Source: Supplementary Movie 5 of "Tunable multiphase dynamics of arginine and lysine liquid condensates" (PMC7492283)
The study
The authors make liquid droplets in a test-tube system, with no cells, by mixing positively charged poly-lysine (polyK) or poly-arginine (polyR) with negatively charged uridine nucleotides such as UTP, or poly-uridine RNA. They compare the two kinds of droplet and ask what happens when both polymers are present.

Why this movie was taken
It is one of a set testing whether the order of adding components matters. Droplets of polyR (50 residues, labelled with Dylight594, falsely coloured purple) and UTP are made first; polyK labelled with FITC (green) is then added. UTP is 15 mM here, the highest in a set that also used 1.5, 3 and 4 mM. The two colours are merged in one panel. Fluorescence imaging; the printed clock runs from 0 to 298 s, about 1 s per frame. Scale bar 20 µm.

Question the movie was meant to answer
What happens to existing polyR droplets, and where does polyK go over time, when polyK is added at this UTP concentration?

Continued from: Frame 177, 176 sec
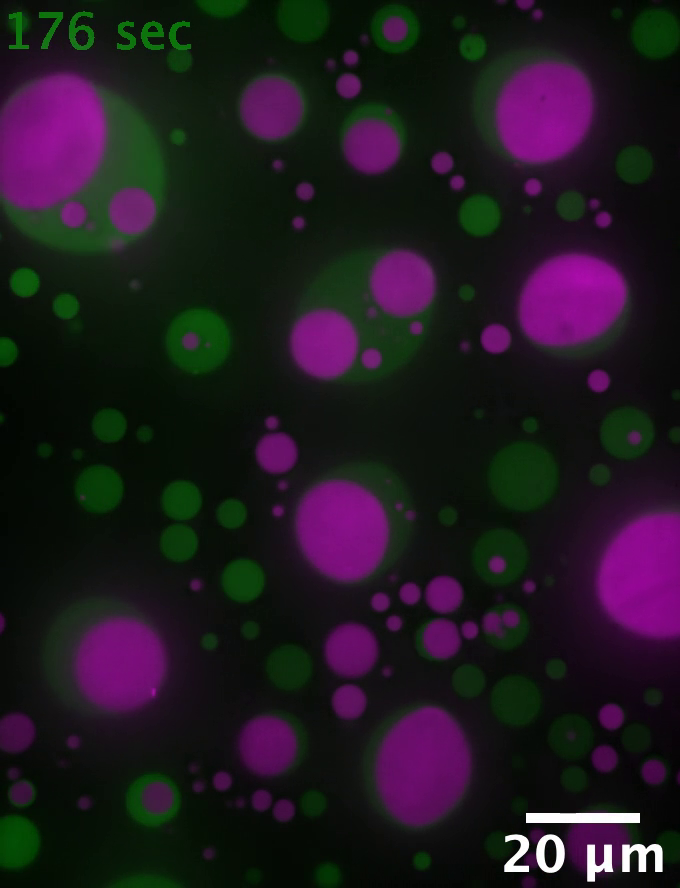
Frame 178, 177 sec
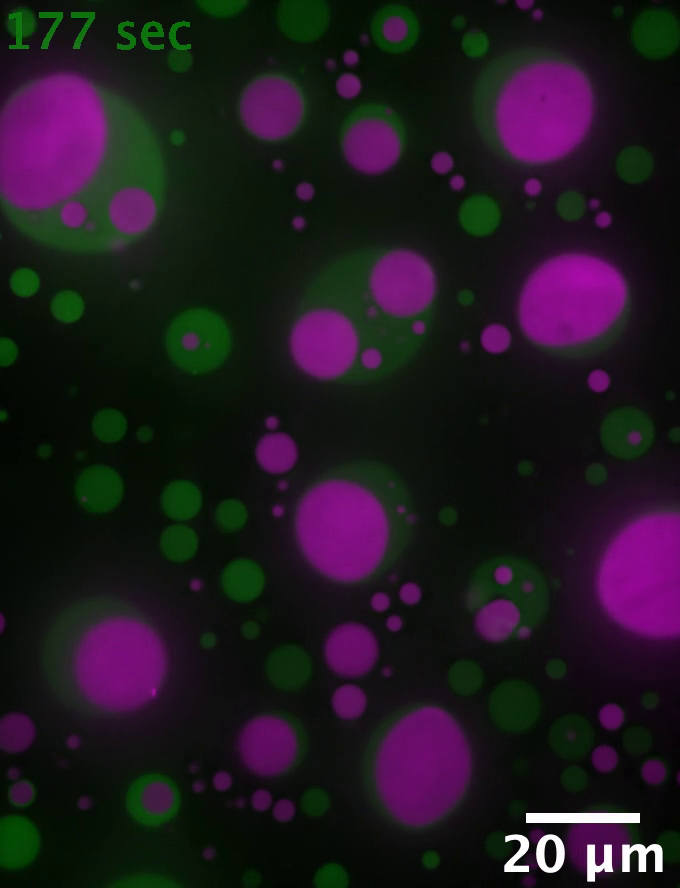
Several neighbouring droplets right of centre have collapsed within about a second into one two-phase droplet. The roughly 12 µm polyK-only droplet, two polyK droplets already holding polyR and a thinly capped polyR have given way to a single polyK body about 14-15 µm across. That is close to the size expected if their polyK volumes simply added. A contact between two polyK droplets probably started a cascade, as each merger's flow and capillary pull brought the next within reach.

PolyR was swept in too: the capped core and its free neighbour, each about 6.6 µm, are gone, and a core about 8 µm wide matches their combined volume, so they probably fused. It is still uneven, with pale overlap from motion between exposures rather than mixing. Three small polyR droplets remain separate; one was enveloped in place, probably stuck to the surface.

A tiny polyK droplet apparently shifted about 7 µm into the vacated space, suggesting a wake. Nearby polyR just left of the merger did not move, so its reach is short.

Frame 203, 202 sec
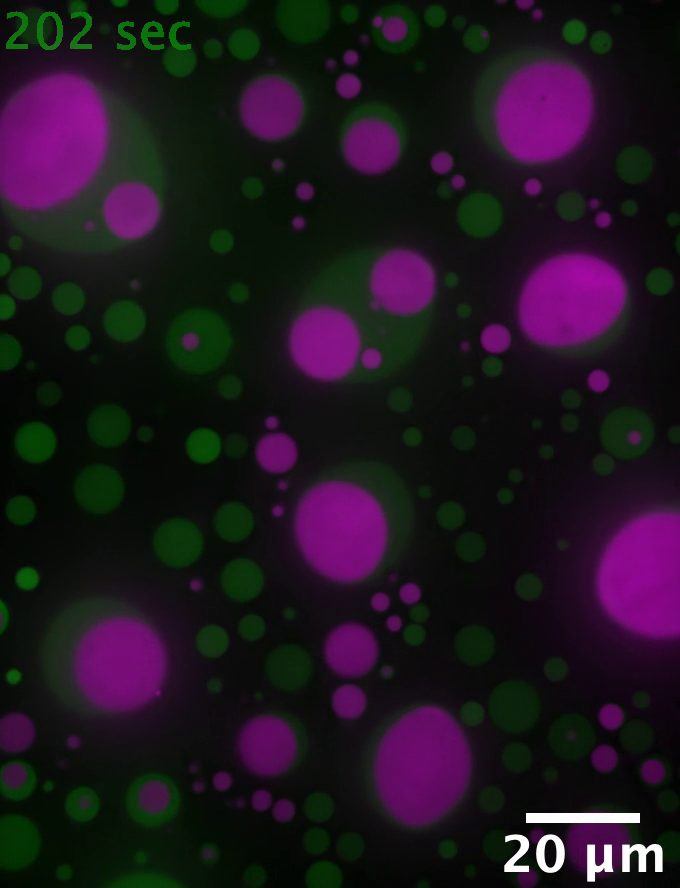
The system is mostly settling, with polyK arriving as many small droplets that remain separate or enclose polyR they land on. Near the lower left, a polyK droplet surrounds a previously bare, small polyR droplet by 194 s, while the large two-phase droplets keep their shapes. New arrivals start bright and then dim alongside older ones, as bleaching would explain, though exchange with solution could contribute.

Coalescence continues locally. Two polyK droplets left of centre become one by 181 s, conserving volume. In the upper-left droplet, a small polyR inclusion disappears beside the core by 181 s, probably by fusing with it. The other large inclusion widens abruptly from about 8 to 10 µm after 198 s. An 80% gain in volume suggests fusion with polyR outside the focal plane.

The merged droplet right of centre is already gone at 178 s, a second after it formed, leaving an empty patch that small polyK droplets begin to refill. The large polyR body at the right edge did not visibly widen. The droplet therefore probably lifted out of focus, or joined a body above or beyond the field, and was caught in transit at 177 s.

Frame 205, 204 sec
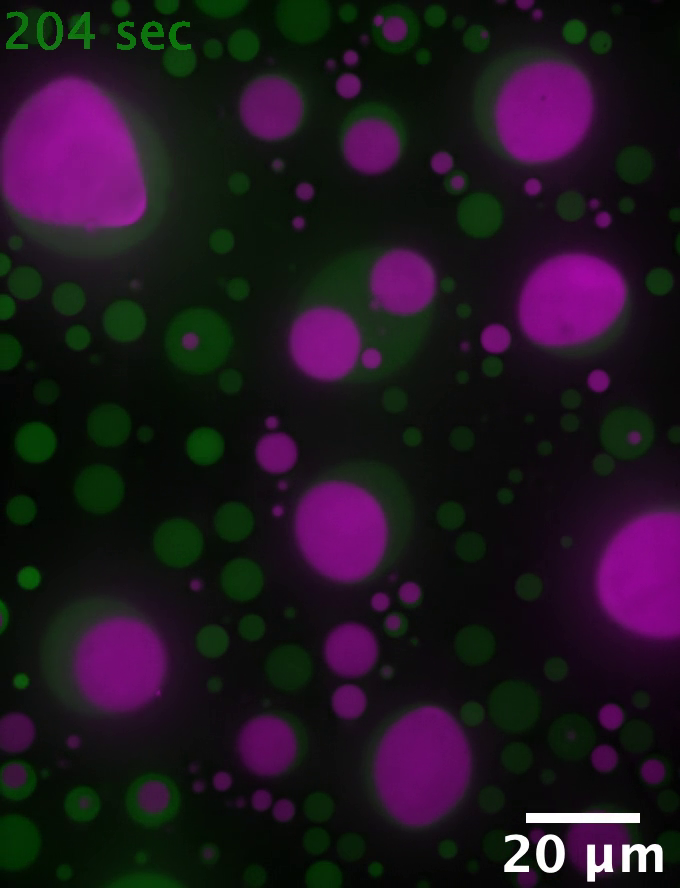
In the upper-left droplet, polyR cores that had stayed separate inside polyK finally touch and fuse, supporting the view that polyK shells delay polyR fusion until contact. The large core and the roughly 10 µm inclusion are distinct at 202 s, shift slightly toward each other and share a pale neck at 203 s, and form one body at 204 s. The polyK between them probably thinned until it ruptured, after which polyR's surface tension widened the neck and pushed polyK aside. The neck's pallor probably reflects motion during imaging rather than mixing.

The new core still has a blunt corner where the inclusion was, so it has not finished rounding up. PolyK remains a continuous outer layer, and the tiny polyR inclusion now sits at the core's edge, apparently unfused.

The central droplet's two cores have not met and are unchanged. Elsewhere, small polyK droplets seem to land on tiny polyR droplets and ring them with FITC, so engulfment continues at small scale.

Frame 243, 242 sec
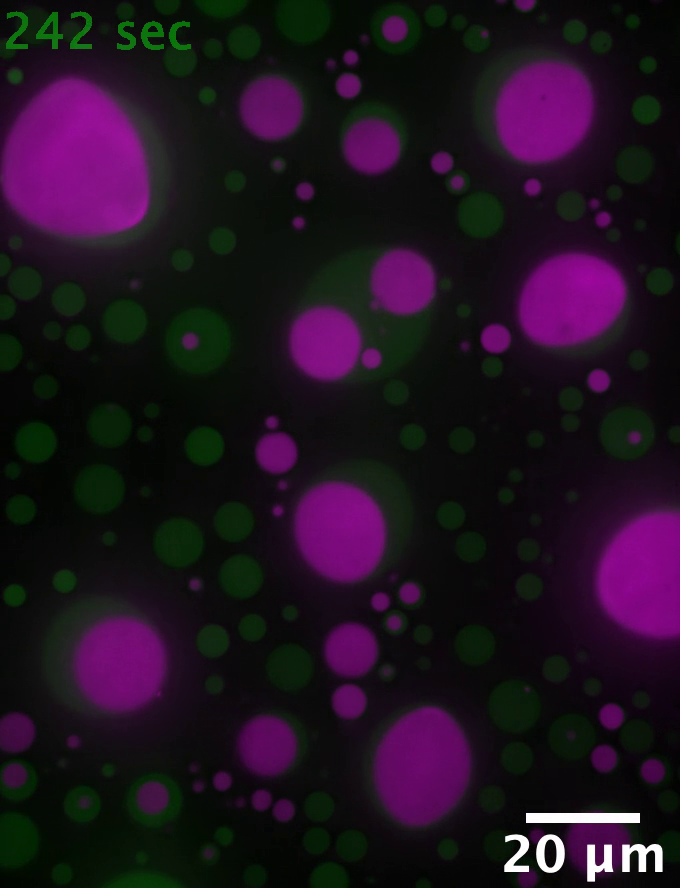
The system has nearly stopped rearranging: it is holding as two-phase droplets beside separate polyK droplets. In the upper-left droplet, the newly fused polyR core relaxes by about 212 s, its lower edge bulging into what was a broad polyK margin and leaving a thinner cap. PolyK was probably pushed aside or over the core rather than absorbed, as the boundary stays sharp. The core then keeps its blunt corners for 30 s, although fusion took seconds, so surface pinning probably resists further rounding. Near the top edge, a tiny polyR inclusion disappears into a polyK droplet's core after about 206 s, probably by fusing.

A few small polyK droplets still drift in. One crosses in at the left edge from about 207 s and then stays put, as if it settled and stuck, while another creeps up to the lower-left two-phase droplet and merges into its polyK at 210 s, so polyK still fuses on contact. Larger neighbours neither merge nor visibly ripen, and the central droplet's two cores remain apart. This stability probably reflects pinning and fewer collisions, not necessarily equilibrium. FITC in polyK-only droplets falls by about a fifth while their diameters stay within 1%, which favours bleaching over polyK loss.

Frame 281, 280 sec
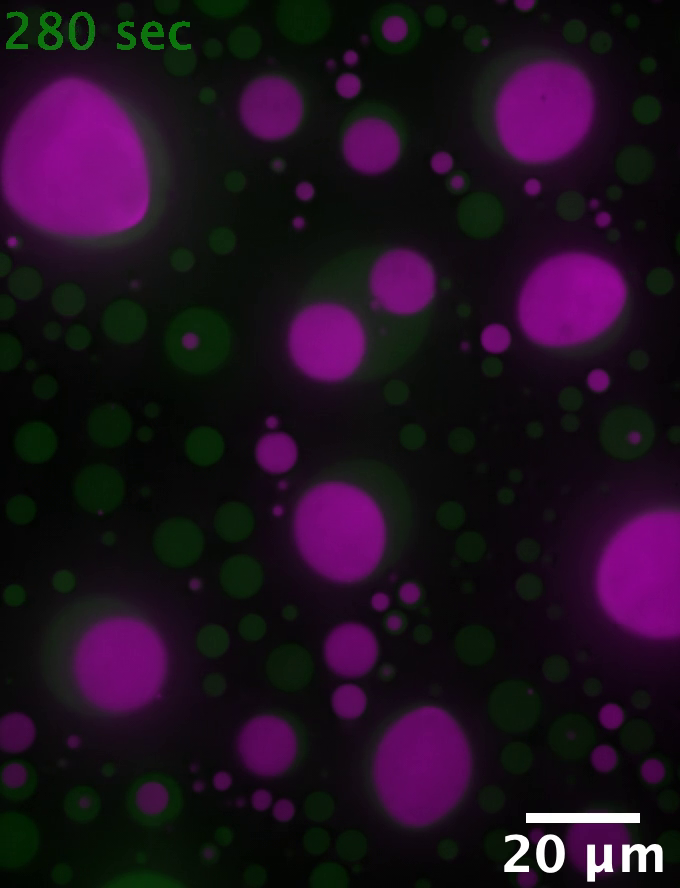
The central two-core droplet is still slowly consolidating its polyR, although the rest of the system is almost at rest. The lower-left core keeps its size until about 255 s, then widens by roughly 5% by 261 s and touches the 3.5 µm polyR inclusion beside it. By 267 s the inclusion is gone, probably fused with the core, and the core stays round. The widening came first and represents more volume than the inclusion held, so the core probably absorbed polyR lying out of focus beforehand, and that growth may have closed the polyK gap. The two main cores remain about 4 µm apart, so polyK still separates them.

A few tiny polyR droplets also appear on or beside polyK droplets at the left, one lingering from 261 to 274 s and then leaving, so some polyR is still mobile. Elsewhere, boundaries stay sharp and sizes steady while FITC dims, which again favours bleaching. The coexisting phases therefore persist without visible mixing, and polyR coarsens by occasional contact.

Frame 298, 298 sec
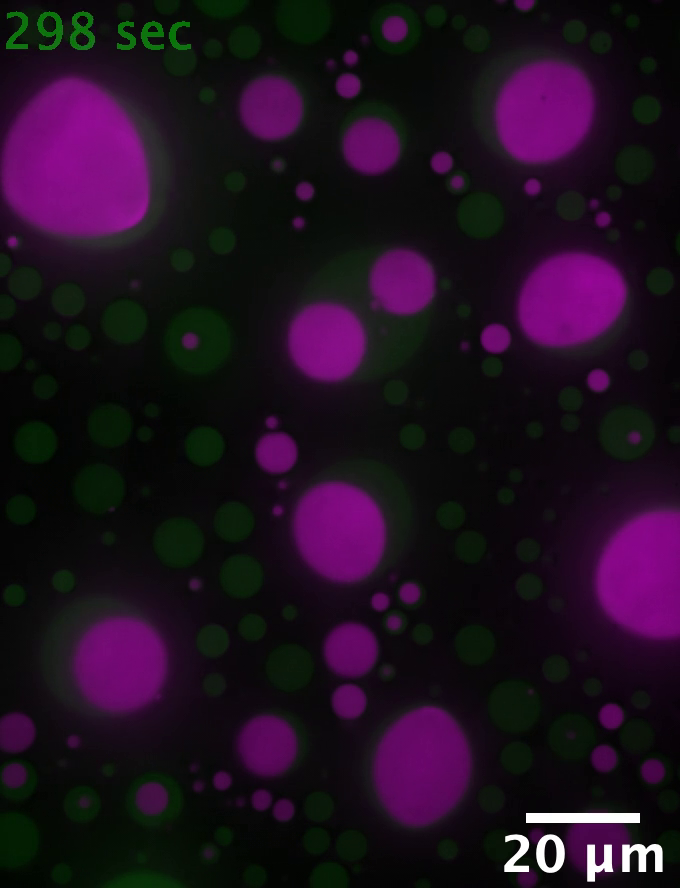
The system has come almost to rest as coexisting polyR and polyK liquids. Over 18 s no sizeable droplets fuse, move or change size: the central pair of polyR cores stays separated by polyK, and the large upper-left core keeps its blunt corners. Only a few polyR specks beside or on small polyK droplets shift or leave, so little mobile polyR remains.

PolyR sits inside polyK, never the reverse, as expected if polyR has the higher interfacial tension with the solution, probably because guanidinium holds UTP more tightly. A polyK coat then lowers the energetic cost. Many polyR droplets remain bare or only capped, so engulfment is limited by encounters and perhaps by surface pinning, and this need not be equilibrium.

At 15 mM UTP, then, added polyK neither visibly dissolves polyR nor mixes into it, but forms its own phase around or beside it. Enough UTP for both polymers would explain this, although UTP itself is unlabelled.

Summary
PolyR and UTP start as one liquid phase, probably held together by guanidinium–phosphate attractions. The droplets stay nearly unchanged for about 70 s. FITC haze appears from about 60 s, and from 76 s polyK lands already condensed, presumably with UTP, probably settling from above. It first wets the gaps between polyR droplets as a network, then rounds up within seconds and draws them together without mixing. From 76 to 156 s, polyK engulfs groups of polyR droplets this way, and their contents fuse into large cores capped or rimmed by polyK. Two-phase droplets also join one another, which accounts for several of the polyR groups that vanish; others leave view unexplained. PolyK droplets fuse with each other more readily than the cores inside them do: two cores in the upper-left droplet merge only at 203-204 s, and the central pair never does. Later polyK arrives mostly as small droplets, which stay separate or surround small polyR. By 298 s rearrangement has almost stopped, leaving two-phase droplets, polyK-only droplets and some bare polyR. This may be an arrested state rather than equilibrium.

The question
At 15 mM UTP, existing polyR droplets persist as a separate liquid. Many are gathered and fused into larger cores; others stay bare and keep their size. PolyK forms its own phase, which encloses or caps polyR and also exists as polyK-only droplets. The movie answers this clearly for where the labelled polymers go: 0 and 11 s show the baseline, 76 to 87 s arrival, 156 and 202 s engulfment and separate polyK, and 298 s sharp boundaries persisting. It answers only partly why, since UTP is unlabelled. The companion movie at 1.5 mM supports a role for UTP supply: there polyK stays as a diffuse haze with no separate polyK droplets seen, and polyR droplets narrow by about 14% between 45 and 297 s, as if polyK drew UTP away. Slight exchange between phases and the final equilibrium remain unresolved.

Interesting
First, polyR consistently forms the core and polyK the outer phase, as in other work where UTP/R10 cores sit inside UTP/poly-lysine shells (PMC12232295). PolyR may have the higher interfacial tension with the solution. I am confident of the arrangement, moderately of the cause. Measure the interfacial tensions and contact angles, and reverse the order of addition; the companion 15 mM movie meant to do so shows no labelled polyR reaching the imaged field in the frames checked, so it does not settle this.

Second, polyK hastens polyR fusion during capture but then keeps cores apart. A draining polyK film could set the delay, though surface pinning could too. I am fairly sure of the pattern, less of the mechanism. Image confocal z-stacks on non-stick surfaces and vary polyK viscosity.

Third, several polyR cores stay egg-shaped or blunt-cornered to 298 s, although others fuse within seconds. Pinning seems likelier than hardening, with moderate confidence: the central core suddenly drew back one corner and shifted about 2 µm near 160 s, yet stayed oval. FRAP inside cores, together with different chamber coatings, would separate the two. FRAP and partition measurements could also test whether the paler polyK around cores contains some polyR or only out-of-focus light.

